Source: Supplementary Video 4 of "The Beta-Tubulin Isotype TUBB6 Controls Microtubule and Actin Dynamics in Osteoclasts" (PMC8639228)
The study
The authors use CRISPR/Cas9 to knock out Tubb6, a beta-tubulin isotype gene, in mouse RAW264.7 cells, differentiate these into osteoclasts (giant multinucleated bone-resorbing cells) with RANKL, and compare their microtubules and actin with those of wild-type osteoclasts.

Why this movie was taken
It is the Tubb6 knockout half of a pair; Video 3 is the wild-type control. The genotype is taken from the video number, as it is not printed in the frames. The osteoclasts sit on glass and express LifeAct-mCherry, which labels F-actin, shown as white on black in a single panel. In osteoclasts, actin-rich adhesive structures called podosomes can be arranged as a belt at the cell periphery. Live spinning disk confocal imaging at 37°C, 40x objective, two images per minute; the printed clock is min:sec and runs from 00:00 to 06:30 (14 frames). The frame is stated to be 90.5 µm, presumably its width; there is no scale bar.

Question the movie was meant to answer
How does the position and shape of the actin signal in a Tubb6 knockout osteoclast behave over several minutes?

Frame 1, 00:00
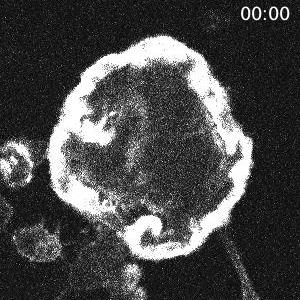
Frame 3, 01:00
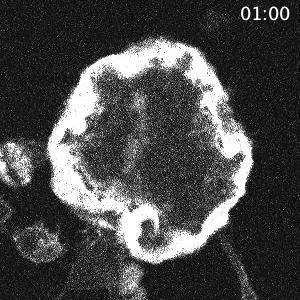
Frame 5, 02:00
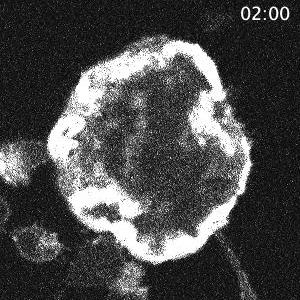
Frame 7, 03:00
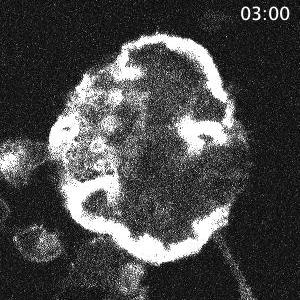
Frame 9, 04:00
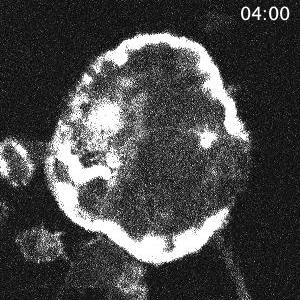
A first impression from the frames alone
Belt segments fail through a repeated local sequence: broaden, turn hazy, dissolve; a thin edge rim sometimes follows. Seen: the upper-left and top belt is broad until 01:30, hazy at 02:00 and largely dissolved by 02:30-03:00, while a thin sharp rim appears at the top edge. The upper-right belt broadens at 04:30, is hazy on its outer side at 05:00, is mostly gone at 05:30, and a thin arc appears at 06:30. The bottom belt turns hazy at 06:00 and patchy at 06:30. Regions do so at different times. Inference: the belt may act as a set of locally excitable units, each with a growth phase, collapse and refractory interval, rather than losing podosomes at random. Broadening with outer dimming could be an early sign of collapse. In this view loss of Tubb6 might affect coordination between units rather than assembly itself.

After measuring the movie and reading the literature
Normal cells also renew actin belts in cycles
The widen, fade and re-form pattern seen at parts of one knockout cell's actin belt also occurs in the one normal control cell filmed; the knockout cell differs mainly in one large gap on its right side that opens and is not refilled during the movie.

Osteoclasts on glass hold on with a peripheral belt of podosomes. In one Tubb6 knockout cell the first reader saw segments widen, turn hazy, dissolve and sometimes leave a thin rim, and proposed locally excitable units whose coordination needs Tubb6.

What cannot be tested comes first: there is one whole-belt cell per genotype, 14 frames, clipped belts and no microtubule channel. Cause, mechanism and refractory intervals are therefore open.

The local events are seen. Drift is small and other sectors stay sharp while one fades. The upper-left belt goes from 5.5 to 8.6 to 3.2 um while a bright rim returns, and the upper-right belt is nearly gone by 06:00. The fixed order is not confirmed. The right flank thins from 4.4 um to nothing without widening. With one rule for both cells, widening of at least 1.5 um preceded 4 of 9 knockout and 2 of 6 wild-type rim losses. By position it preceded 39% of knockout losses, against 44% at reference times.

The control speaks against a knockout-specific sequence. In the single wild-type cell the left flank widens and thins twice, 7.9 to 3.3 to 7.2 to 2.0 um, with peaks about 3 min apart, and a right-flank segment does likewise. Those segments were chosen from the kymograph.

Outcome differs, with a caution. Belt narrower than 1.5 um covers 32% of the knockout edge in the last frame and none of the wild-type edge, and 15% of the knockout edge stays lost for at least four frames against none. Among rim losses with enough follow-up, 3 of 5 refilled in the knockout and 4 of 4 in wild type. Yet both knockout failures belong to one right-hand gap, and partial thinning below 2.5 um is equally common (47% and 46%). One accident in one cell would give the same numbers.

The best reading is ordinary local renewal of belts on glass, with one unfilled gap in the knockout cell. Whether Tubb6 loss impairs refilling is inferred, and I put it at 20%.

The source paper shows these two cells in Figure 4 and Supplementary Figure 4 and reports lower overlap in 21 knockout than 22 wild-type cells; Figure 1 and Supplementary Figure 1 count abnormal belts in fixed cells. I found no account there of the sequence. Local instability of actin rings in normal osteoclasts is known (PMC3230604), and actin waves have been proposed. Batsir 2017, possibly closest, could not be opened. What remains is a recount: refilled against unfilled losses in the existing movies.

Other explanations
1. Reader's idea: independent excitable units with growth, collapse and refractory phases, coordination altered by Tubb6 loss. For: sectors act at different times; WT repeats at about 3 min. Against: present in WT; widening precedes only 4 of 9 KO and 2 of 6 WT rim losses; no refractory phase can be measured; KO width patterns match best after a sideways shift of about 8-13 um over 1.5-2 min (r 0.21-0.50, weak), so sectors may not be independent. About 7% as stated.
2. One-off retraction or weak adhesion on the KO right side, unrelated to Tubb6 or to a cycle. For: single connected gap, steady thinning at 0-30 deg. Against: the paper's 21 KO cells do show lower persistence. About 45% for that gap.
3. Focus or height change. Against: other sectors and neighbours stay sharp. About 5% as main cause; local edge lifting not excluded.
4. Clipping makes dense belt look broad. Can alter apparent width, cannot empty a segment. About 10% for part of the widening.
5. Selection by eye: a big fall has to start from a wide belt. Favoured by the reference-time test (39% versus 44%); about 60% as the reason widening looked like an early sign.

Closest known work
Nearest paper opened: PMC3230604. On uniform vitronectin glass, normal osteoclast actin rings expand outward at about 1-3 um/min, are unstable and often fragmented (about 60%), with locally regulated arrest. Same: local instability in normal cells. Different: no Tubb6, no belt-width time course.
PMC8639228 (source, opened): same two cells; lower belt persistence in KO; no cycle analysis.
PMC5979552 (review, opened): self-organized actin waves proposed to drive podosome patterns; trailing belt segments unstable; overlaps the 'excitable' idea.
PMC5550915 (opened): RAW264.7 belts show podosome oscillation and sporadic actin flow; travelling waves also seen.
PMC9255968 (opened): local synchrony of actin cores in human sealing zones on bone, periods about 100, 25 and 7 s.
PMC10834693 (opened): microtubule loss disorganizes belts through RHOA/ROCK.
PMC5070766 (opened): podosome half-life 2-4 min on glass.
Not readable: Batsir, Geiger and Kam 2017, PMC5347972; from memory it reports local belt dissociation in RAW264.7 cells on glass with microtubules lining stable regions. Possibly the closest paper, so novelty is uncertain.
Left as new: only a roughly 3-min widen/thin repeat at WT flank segments (one cell) and a possible split of the KO defect into refilled and unfilled losses.

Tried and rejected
Went against my reading: partial thinning is as common or commoner in WT (2.5 um: 47% KO, 46% WT; 3 um: 54% KO, 72% WT); 3 of 5 followed KO rim losses refilled; two WT rim-loss events did not recover, but both had only 0-1 frames of follow-up; widening preceded only 2 of 6 WT losses; WT lag-1 correlation r -0.20 differs from the KO.

Method steps dropped: automatic masks merged KO neighbours and lost the WT interior; first KO contour sat inside the belt at the top, replaced by a wider reference with per-position edge; neighbour-contact and bright-fold sectors excluded. Lateral speed: WT fit at search limit, KO weak, no speed claimed. Refractory interval: cannot be run on 14 frames. Second KO or WT belt movie: not available. Drift and repeated frames: not supported.

Literature: eight searches gave no paper with this sequence in Tubb6-null cells; PMC5347972 and PMC149979 were unavailable.

